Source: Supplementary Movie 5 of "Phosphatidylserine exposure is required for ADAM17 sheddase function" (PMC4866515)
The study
The authors ask whether the lipid phosphatidylserine (PS), normally kept in the inner leaflet of the plasma membrane, has anything to do with how ADAM17 cuts proteins from the cell surface. They use several cell types and stimuli.

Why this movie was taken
PSA-3 cells are mutant CHO-K1 (hamster) cells lacking PS synthase 1. Their PS content falls in medium with dialysed serum and can be normalised by adding ethanolamine. The cells here were cultured without ethanolamine; a companion movie shows cells with it. They were pre-incubated for 15 min, then stimulated with the calcium ionophore ionomycin (1 µM). Green is pSIVA, a cell-impermeable probe in the medium that fluoresces only when bound to membrane, reporting PS in the outer leaflet. Grey appears to be transmitted light. Confocal live imaging, 60x objective, 2x zoom, 37 °C, one image every 30 or 60 s. Single panel; the clock runs from 00:00 to 45:00 (apparently min:s). Whether it includes the pre-incubation is not stated. The scale bar is unlabelled; the matching figure uses 10 µm.

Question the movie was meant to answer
Does pSIVA signal change on these cells over the recording, and if so when, where and how much?

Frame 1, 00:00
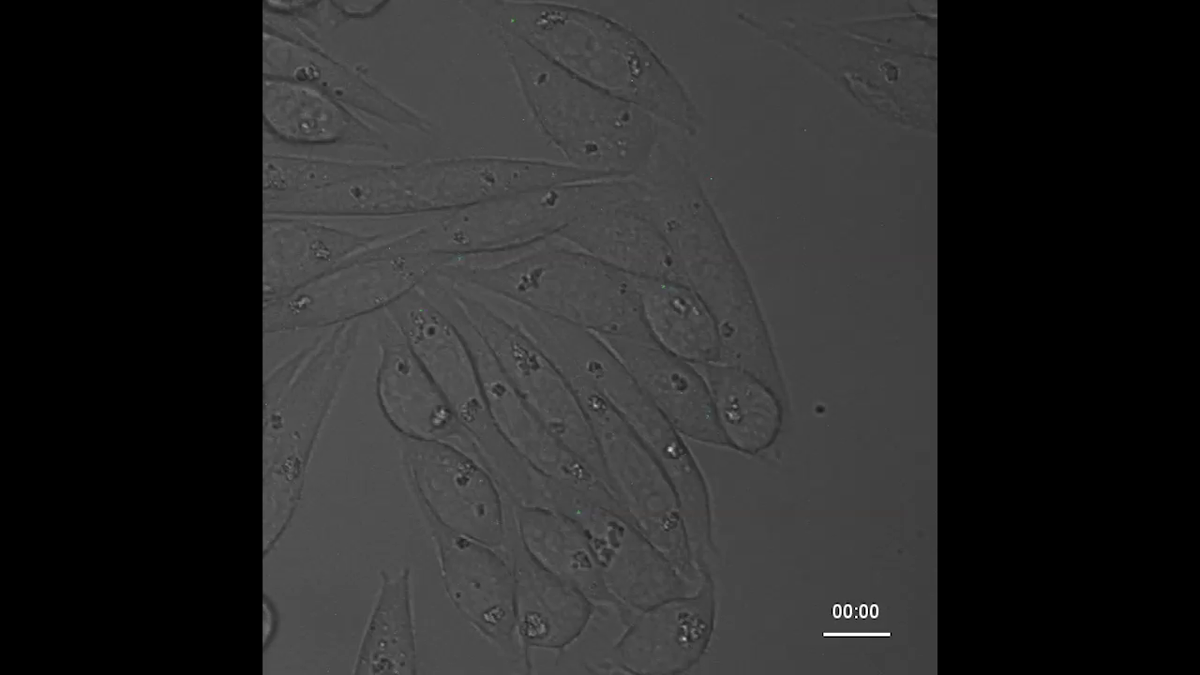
These PSA-3 cells are keeping phosphatidylserine off their outer surface. pSIVA, which lights up only on exposed PS, gives just a few isolated specks and outlines no cell, although the medium bathes their free edges. The cells look healthy: spindle-shaped and spread, packed side by side with tapering ends, smooth-edged and without blebs. The refractile clusters in their cytoplasm are probably vesicles or lipid droplets.

In mammalian cells generally, ATP-driven flippases return PS to the inner leaflet. A large calcium rise can inhibit them and switch on scramblases such as TMEM16F, which let lipids move both ways so that PS appears outside. Ionomycin forces that calcium rise. These mutants lack PS synthase 1, which makes PS from phosphatidylcholine, and must rely on synthase 2, which uses phosphatidylethanolamine. Without added ethanolamine, that supply runs short and total PS falls. The movie therefore asks how much PS a depleted membrane can still expose, and so whether ADAM17's cutting at the surface could depend on it.

A dark surface fits intact asymmetry, but low PS would also keep the signal down, so this frame cannot separate them. It is also unclear whether ionomycin is already present at clock zero.

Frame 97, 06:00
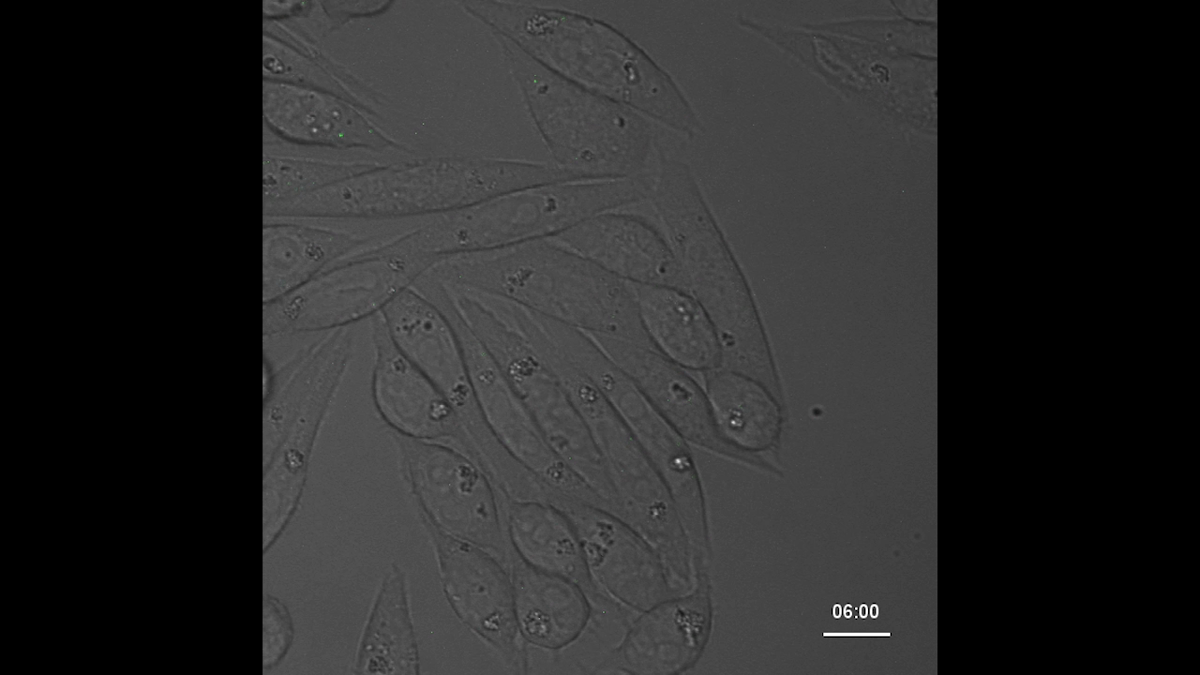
The PSA-3 cells still hold almost no detectable PS on their outer surface, six minutes on. No cell has gained a pSIVA outline, even along edges bathed by medium. Most specks come and go without building up. The exception is one spot near the edge of an oval cell at the margin of the group, present since about 04:00; it could be a small PS-bearing membrane patch, stuck debris or internalised probe, and is too little to call a response.

The cells otherwise behave as living, motile cells: vesicle clusters shift and loosen, a few thin tips extend or draw back slightly, and none blebs or swells.

In other cells, ionomycin can expose PS within minutes. If it is already acting here, this silence would fit too little PS to display, or scramblases not yet engaged. If the clock includes the pre-incubation, the cells are simply unstimulated, and the frames cannot tell which.

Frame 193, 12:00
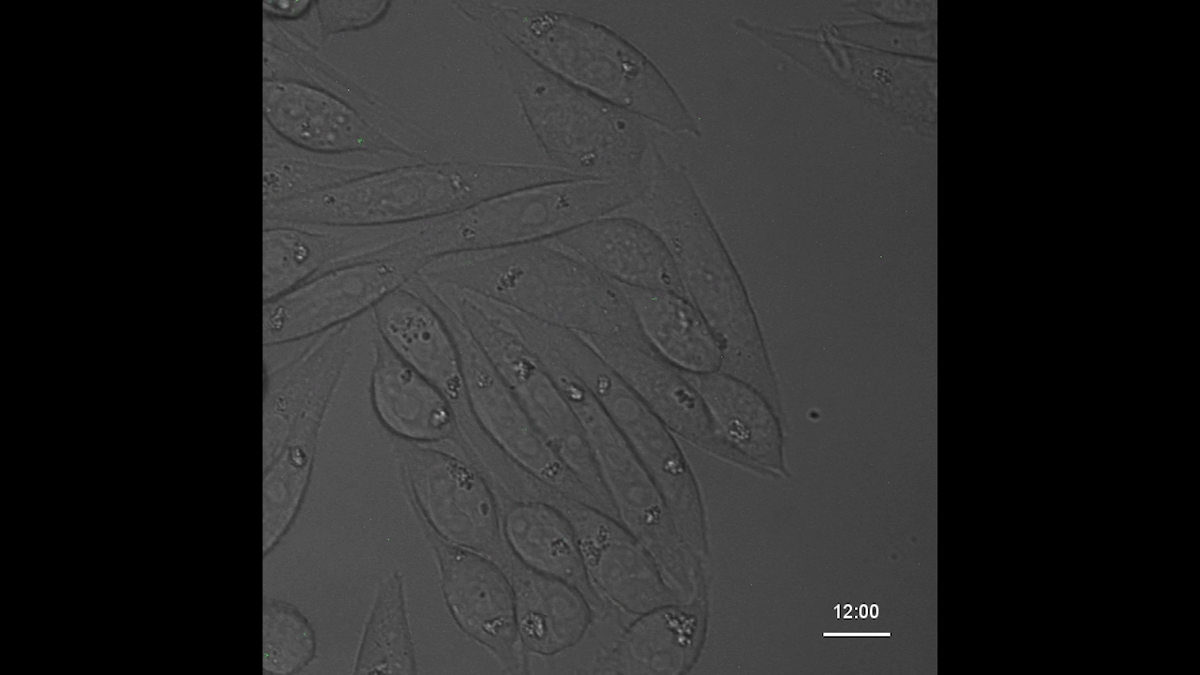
The PSA-3 cells still expose almost no PS: through 12 minutes no cell has gained a pSIVA outline, and the few new specks, such as one on a cell low in the group, fail to build up. The spot at the oval cell's edge has shifted a few micrometres toward its tapered end and is now dimmer. This weakens the idea of a fixed, growing patch of PS and better fits a stuck particle, a probe-carrying vesicle or a tiny mobile patch.

The cells' shape changes look like ordinary motility. The small cell at the group's free tip was rounded at 06:00; it became angular by about 08:00–09:00 and now reaches into a pointed end, probably through actin-driven spreading. Vesicle clusters keep rearranging, and no cell blebs or swells, so there is no visible sign of calcium-overload injury.

If ionomycin arrived at zero, continued silence increasingly suggests limited PS or little scrambling. If the 15-minute pre-incubation is included, stimulation has not yet begun.

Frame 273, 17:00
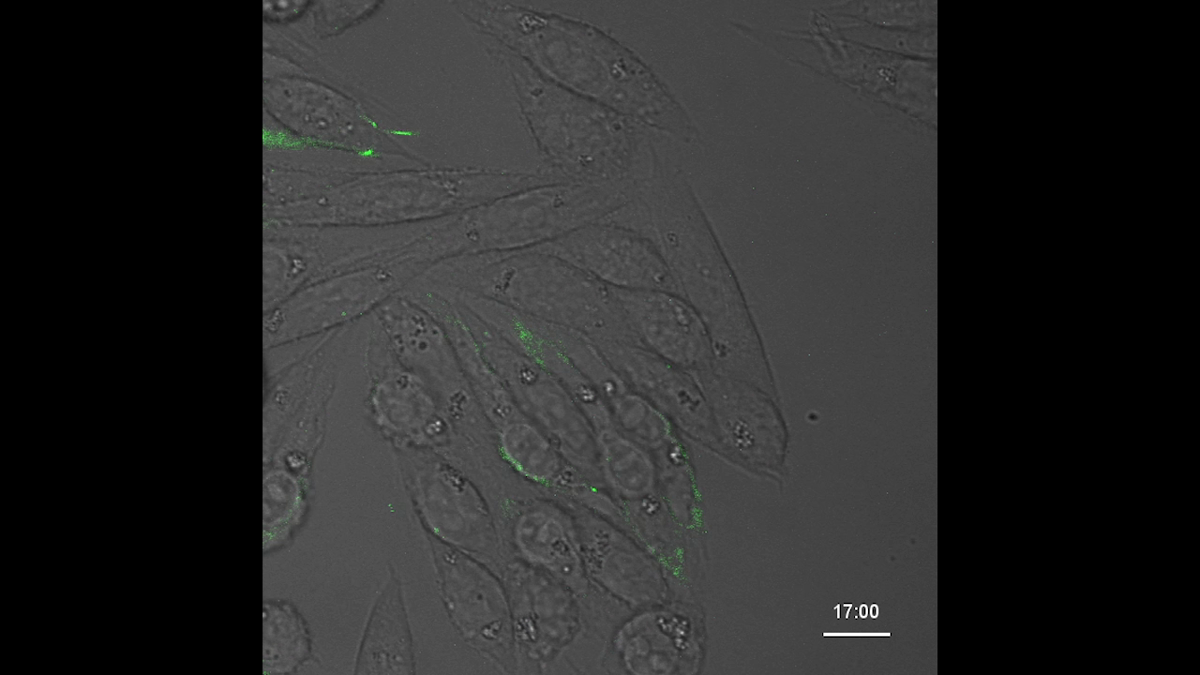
Several PSA-3 cells now abruptly expose PS, most likely because ionomycin has just raised their calcium. The surface stays dark through 16:00; pSIVA appears at 16:30 in the central bundle, on one cell at the group's side and beside the upper oval cell, and labelled area grows about fourfold by 17:00, brightest on the oval cell's edge and thin processes. Margins begin to roughen at 16:00, and by 17:00 several cells have drawn in and carry small scalloped protrusions, probably from calcium-driven cortical contraction, though a small focus shift may add to the change.

This timing strongly favours a clock that includes the 15-minute pre-incubation, so the earlier silence was probably an unstimulated baseline. Companion PSA-3 cells with ethanolamine also label only from about 15:00-15:30.

Scramblase activation with flippase inhibition could explain exposure this fast. Yet most cells remain dark, including some with scalloped margins, so shape change and detectable PS do not match cell for cell. At 17:00 the ethanolamine companion has about 3.5 times more labelled area per cell-covered area, so exposure here looks later and weaker, though only one field of each is shown.

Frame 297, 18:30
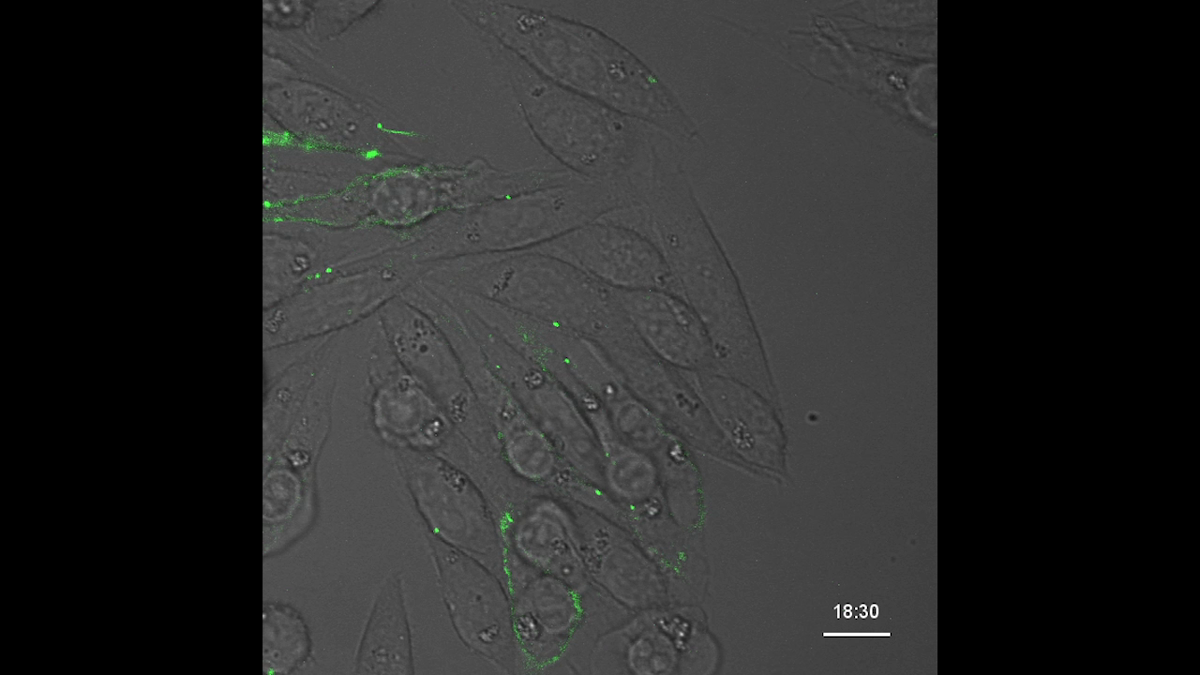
PSA-3 cells are exposing PS one after another, and in several the exposure is already fading. The spindle cell below the upper oval cell goes from almost dark at 17:00 to pSIVA along both margins by 17:30, as its body draws in around a more prominent nucleus. A cell low in the group, scalloped but dark at 17:00, is outlined by 18:00. Here contraction precedes detectable PS, so some of the earlier mismatch was delay; yet another scalloped cell beside the central bundle still lacks a clear rim.

Meanwhile, rims in the central bundle and on the cell at the group's side weaken within 90 s. That side cell and one at the lower edge now bulge into smooth, nearly dark margins, probably membrane lifting from a weakened cortex. Fading could reflect flippases recovering PS, endocytosis, vesicle shedding or membrane leaving focus. New bright puncta could be internalised or shed PS-bearing membrane. Staggered onset suggests that calcium rise or scramblase activation varies between cells.

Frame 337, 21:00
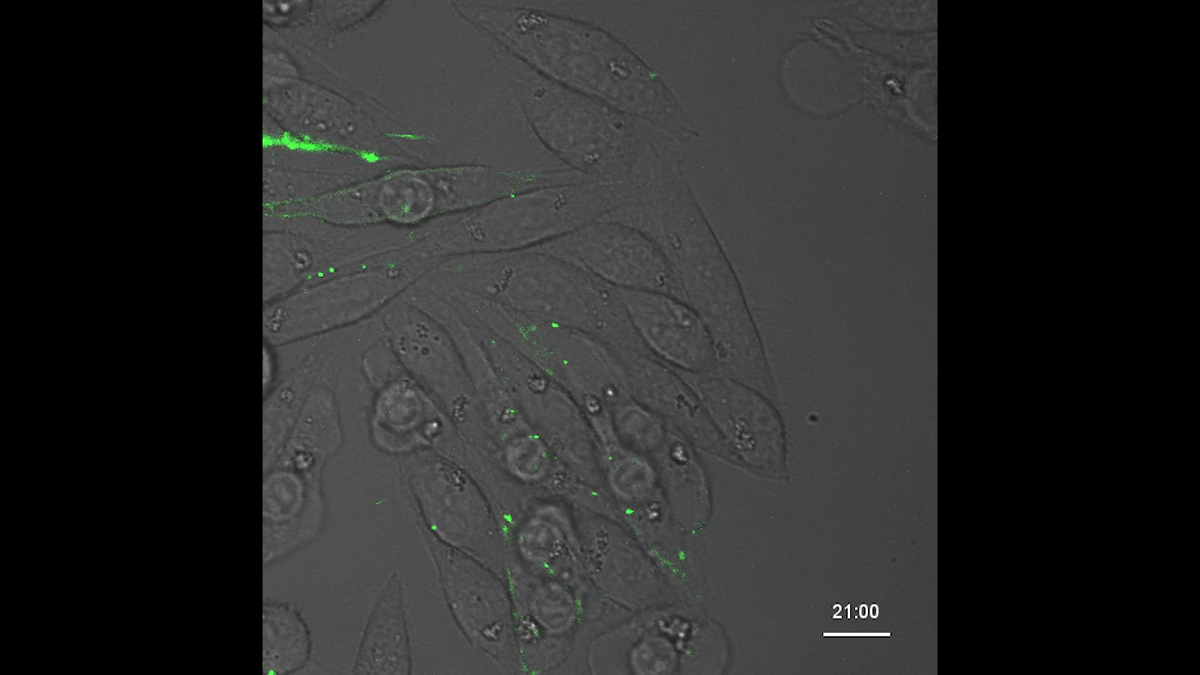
The PSA-3 cells' PS response is receding rather than spreading: no further cell gains a pSIVA rim. The spindle cell's outline thins to about a third of its 18:30 signal, mostly by 20:30, as its scalloped margins smooth and its body fills out again, suggesting that contraction and PS exposure subside together. The low cell's rim breaks down into scattered puncta. The strand by the upper oval cell instead becomes denser and nearly doubles its signal, so bleaching or probe loss alone cannot explain the fading. Flippase recovery, endocytosis or shedding remain possible; puncta lingering along cell borders and a faint patch over the spindle cell's nucleus could be retained or internalised membrane.

Meanwhile, swelling spreads. A separate cell beyond the group inflates a large, smooth bleb from about 19:30, the scalloped cell beside the central bundle raises another, and the lower-edge cell's bulge widens, probably as pressure pushes membrane off a calcium-weakened cortex. The two blebs lack detectable pSIVA, so blebbing here does not require visible PS exposure. No cell floods with signal, as expected if a ruptured membrane let the probe reach inner PS, so the blebs are probably still sealed.

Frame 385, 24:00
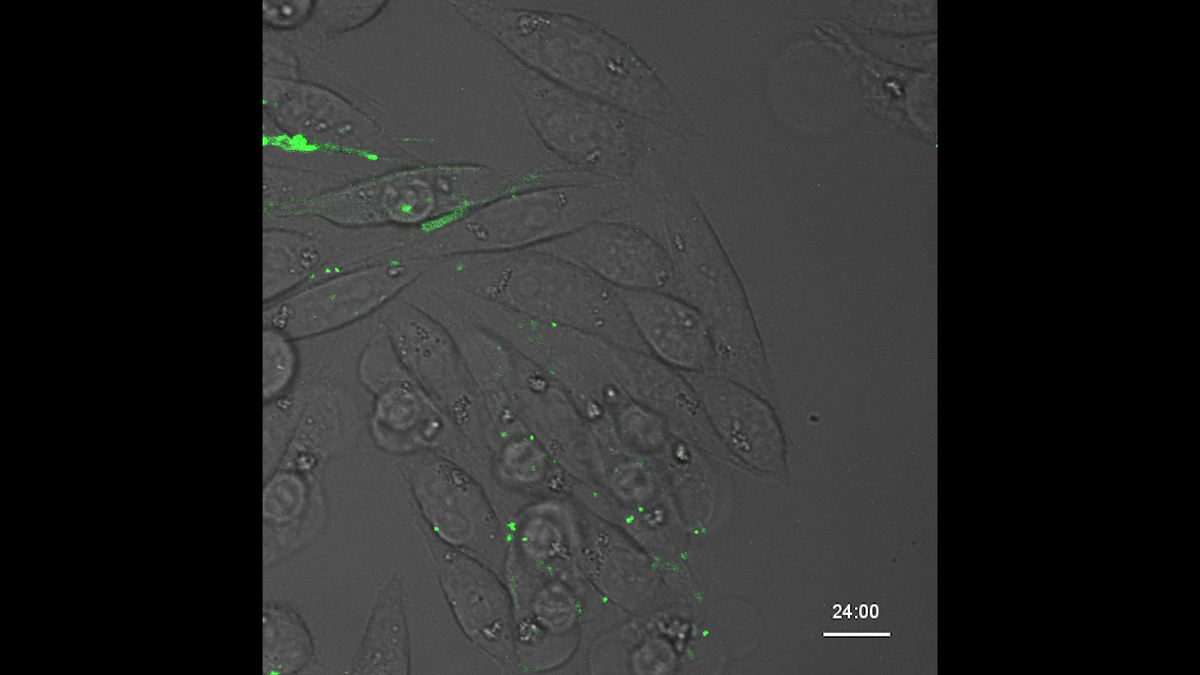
PS exposure is now local: most remaining pSIVA rims keep thinning into puncta, but one new PS-bearing domain forms. It appears at 22:30 as a small patch where the fading spindle cell meets its lower neighbour, and by 24:00 it has lengthened in both directions into a sharply bounded strip along their border. Either cell could own it. It is probably a small bleb or membrane fold squeezed between them, or a patch of renewed scrambling; probe seeping into a cleft is less likely to grow this way. The spot over the spindle cell's nucleus brightens and compacts by 22:30, which fits gathering of internalised membrane or a PS-bearing vesicle on top. The strand by the upper oval cell becomes lumpy, perhaps beading into vesicles.

Swelling advances separately. The lower-edge cell pushes out a second smooth bleb from 22:00, and a cell at the opposite margin balloons. The low cell that exposed PS at 18:00 swells at its far end as its rim dissolves, leaving puncta mainly at the bleb's foot and beside the nucleus, while the isolated cell's bleb widens but pales, perhaps as its contents dilute. Bleb surfaces stay largely free of pSIVA, so swelling and detectable PS exposure remain uncoupled.

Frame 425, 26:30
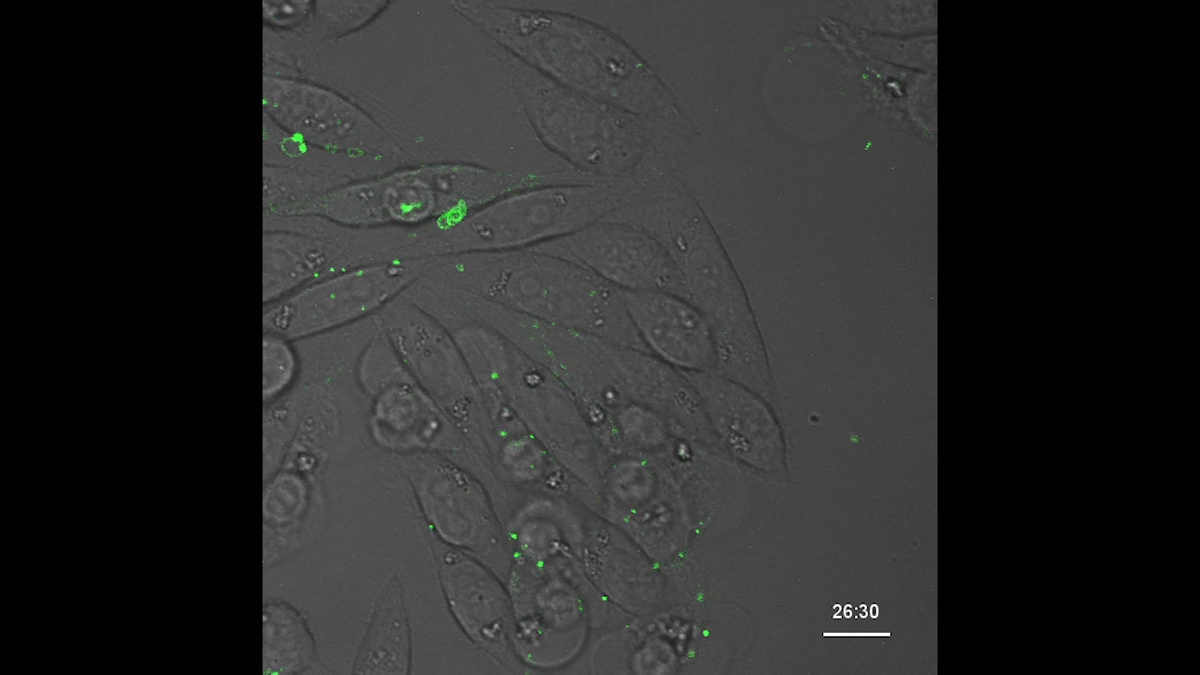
The brightest PS-bearing membranes are now rounding up into hollow, vesicle-like bodies. The strip between the spindle cell and its lower neighbour lengthens and narrows until 25:00, then shortens abruptly by 25:30 into a thick, brighter body, which opens into adjoining loops by 26:30. pSIVA on a contour around a dark centre points to a surface membrane. Such a fast collapse favours a thin process, fold or bleb that lost an attachment, and weakens renewed scrambling in flat membrane; its brightening may be mere concentration. The strand by the upper oval cell likewise thins and breaks into small rings and beads, leaving one large ring with bright knobs. This resembles tension-driven pearling, a possible route to shedding PS, though release is not seen.

The isolated cell, until now almost unmarked, gains puncta around its vesicle cluster from about 25:30, and they build steadily to 26:30, with faint specks on its bleb's rim: a weak, late exposure about nine minutes after the first. Most other cells remain dark or punctate.

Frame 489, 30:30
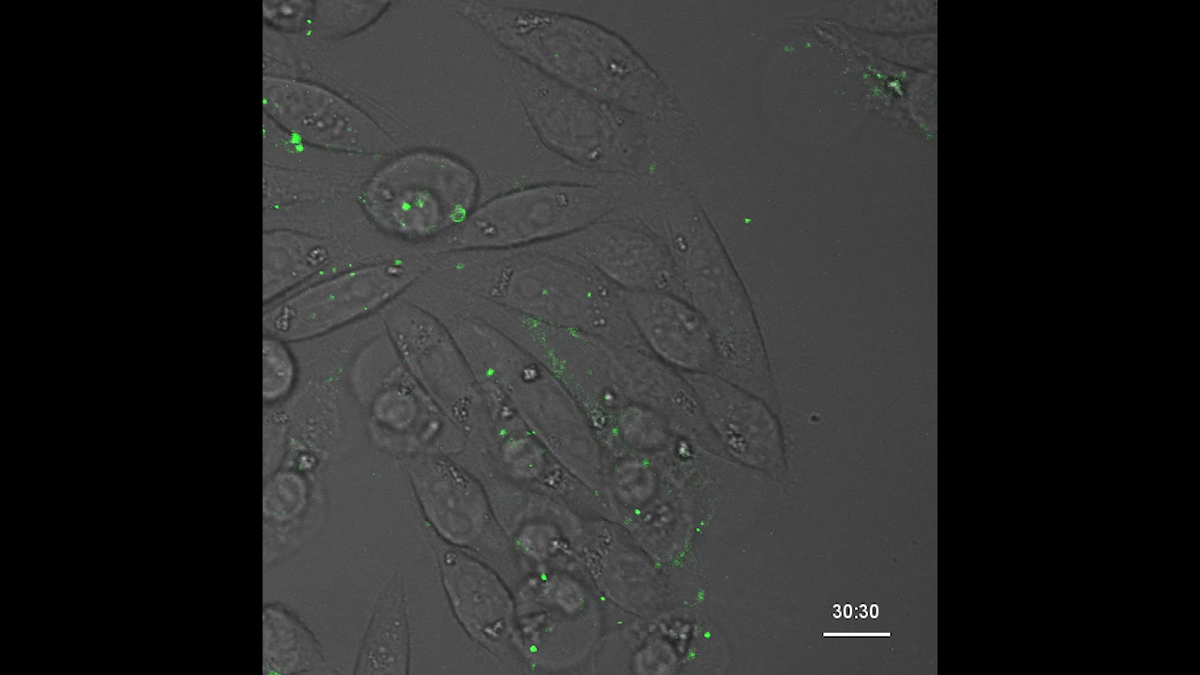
Two PSA-3 cells that exposed PS early now let go of their shape. The low cell outlined at 18:00 rounds into a smooth balloon with a displaced nucleus by 28:00. The spindle cell changes little through 29:00, blunts at its ends by 29:30, and by 30:30 has become a broad oval around its nucleus. Such speed suits sudden loss of adhesion with recoil of a tense cortex, though swelling may contribute. Both events come long after the cells' first contraction and PS exposure, and the new margins stay almost free of pSIVA, so rounding does not require detectable PS exposure. The probe does not flood either interior, so the membranes are probably sealed.

The hollow PS-bearing body at the spindle cell's border shrinks to one small ring as the cell rounds, which suggests it was attached to this cell; its membrane may have been drawn in, shed or moved out of focus. The ring by the upper oval cell collapses into beads.

Elsewhere, weak PS signal slowly gathers: a speckled patch in the central bundle and puncta around the isolated cell's vesicle cluster become denser. Late exposure or probe uptake could explain this.

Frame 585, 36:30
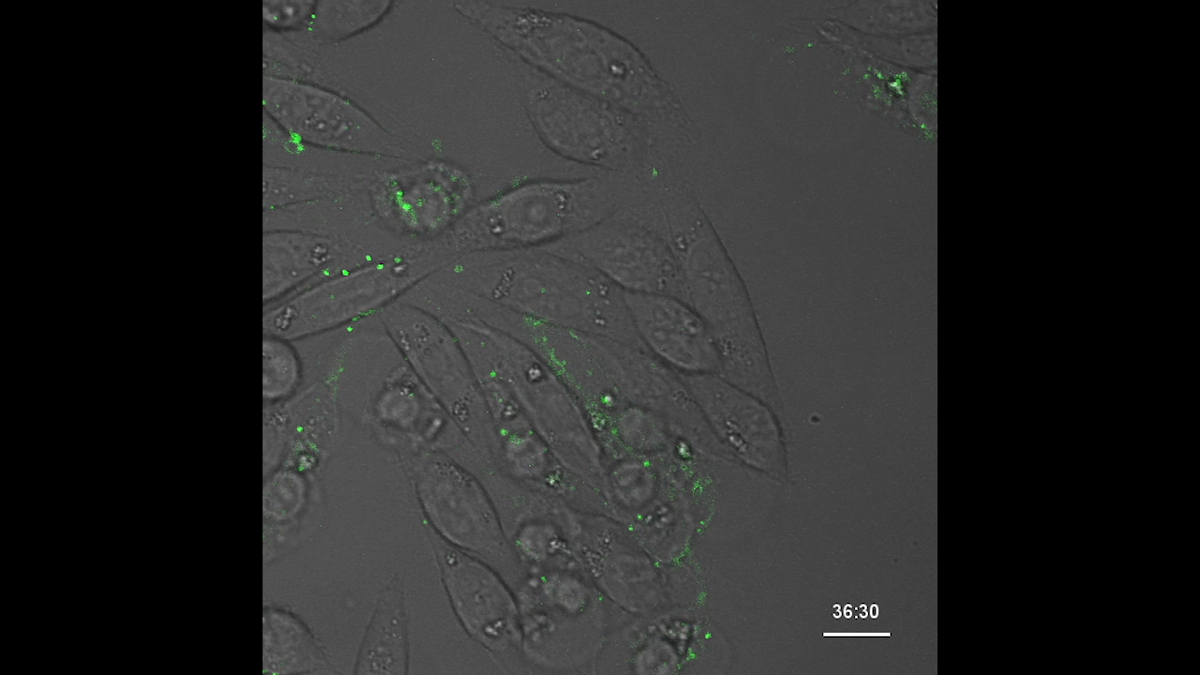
The rounded spindle cell now appears to fail. Its smooth outline, still present at 31:30, breaks by 32:00 and leaves a granular body around the nucleus by 32:30. pSIVA within it stays flat until about 33:00, then roughly doubles by 36:30 as puncta multiply. Collapse first and gradual labelling second could mean that the membrane ruptured, letting the probe reach PS inside, but the lag and the lack of a uniform flood argue against a wide tear; late exposure on a deflated surface or uptake remains possible. The bleb on the scalloped cell beside the central bundle also fades from view by about 33:00, by bursting or by extreme thinning.

The elongated cell below it instead exposes PS locally. Beads that have sat faintly along its upper margin since the first wave abruptly double in signal by 34:30, and a short streak joins its lower margin by 36:30, while its shape holds. These are probably PS-bearing buds or captured vesicles. The spindle cell's lower neighbour begins to shorten and broaden from about 35:00, with only faint specks. Speckling along the central bundle and the lower free margin slowly thickens, yet several cells remain dark, so late PS signal stays patchy and cell-specific.

